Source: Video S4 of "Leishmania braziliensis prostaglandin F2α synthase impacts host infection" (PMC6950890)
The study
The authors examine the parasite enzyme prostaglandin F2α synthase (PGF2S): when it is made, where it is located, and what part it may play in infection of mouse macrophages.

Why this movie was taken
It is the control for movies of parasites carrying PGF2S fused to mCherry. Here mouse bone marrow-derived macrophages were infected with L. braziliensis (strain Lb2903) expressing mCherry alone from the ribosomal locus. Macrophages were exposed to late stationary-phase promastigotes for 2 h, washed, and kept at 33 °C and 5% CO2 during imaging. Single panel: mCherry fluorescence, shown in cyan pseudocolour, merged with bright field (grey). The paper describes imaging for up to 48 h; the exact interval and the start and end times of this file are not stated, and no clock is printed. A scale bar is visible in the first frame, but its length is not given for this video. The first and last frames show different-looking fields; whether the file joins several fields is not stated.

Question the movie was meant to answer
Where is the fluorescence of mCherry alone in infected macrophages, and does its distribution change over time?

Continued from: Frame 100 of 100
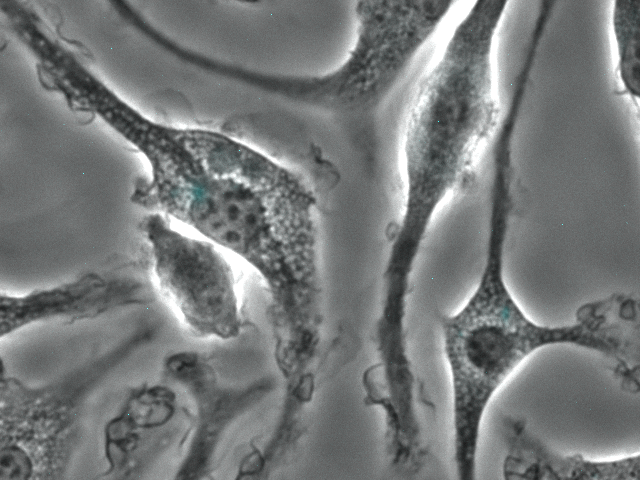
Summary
A bone marrow-derived macrophage keeps crawling and repolarising while *L. braziliensis* persists in it; times are frame numbers because no clock is shown. At frame 1 it holds two mCherry-bright parasites and two larger, faint bodies. The crescent-shaped parasite's flagellum beads into puncta (from about 6), it loses nearly half its mCherry by 11, condenses by 13 and then fades steadily to a small remnant, probably through death and digestion. The other keeps a long flagellum until 42 and is without it from 43. It holds its mCherry until about 57, then declines to about two-fifths by 97–99 and becomes smaller. It looks round and ringed around 81–86 but is oval again at 92–94, so amastigote differentiation is unproven.

The host reverses direction by 27, stretches between opposing arms by 53, then largely holds position from 70, its nucleus deforming as tension probably changes. Its parasite vacuole repeatedly leaves and returns to the nucleus (53–66, 92–100). A second infected macrophage, in view from about 46, cycles through short-lived fronts, carrying one compact mCherry spot and a small punctum. The small neighbour touches the main host but is never engulfed.

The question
The movie largely answers it for this host. mCherry alone stays mainly in discrete parasites or remnants: two bright parasites and two faint bodies at frame 1, one bright parasite plus a remnant at 53, and compact or blurred parasite signal at 80, 88 and 100. The distribution changes only as bodies move, break up or fade. A weak haze that spares the nucleus becomes visible in the host as it narrows (from about 53), but a tall macrophage without a visible parasite has as much or more, so it is probably autofluorescence.

Weak leakage cannot be excluded, because focus, cell thickness and autofluorescence are uncontrolled and only one host is followed well. Simple bleaching does not explain the late loss, since the parasite was stable through the first half and other bodies fell far less. The faint bodies could hold released mCherry within vacuoles. In the paper's companion movie of PGF2S-mCherry parasites, some macrophages show a stronger nucleus-sparing haze, but parasite load and exposure are not matched, so this control alone cannot settle why.

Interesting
1. Two parasites in one macrophage decline differently: one fragments its flagellum, loses mCherry and collapses (6–13), the other drops its flagellum in one step with body and mCherry intact (42–43) and fades only later (57–100). Their vacuoles may differ in acidification or killing activity. I am confident of the different sequences, less of death. A viability reporter with LAMP1 and pH imaging across many hosts would test it.

2. The two faint bodies are separate compartments (53) whose signal barely changes, and one becomes phase-dense, with the parasite beside it for long periods (66–88). It could be a digestive vacuole with parasite debris, or ingested cell material. Its separateness is fairly certain, its identity is not. LAMP1, a parasite membrane marker, DNA staining and electron microscopy could identify it.

3. The parasite vacuole rides over or around the nucleus and away while nearby cytoplasm barely moves (88–95), whereas the second macrophage's spot often follows bulk flow (89–95). Motor transport could place the vacuole near lysosomes. Movement is clear, mechanism a guess. Microtubule labelling, with dynein or kinesin inhibition and faster z-stacks, would test it.

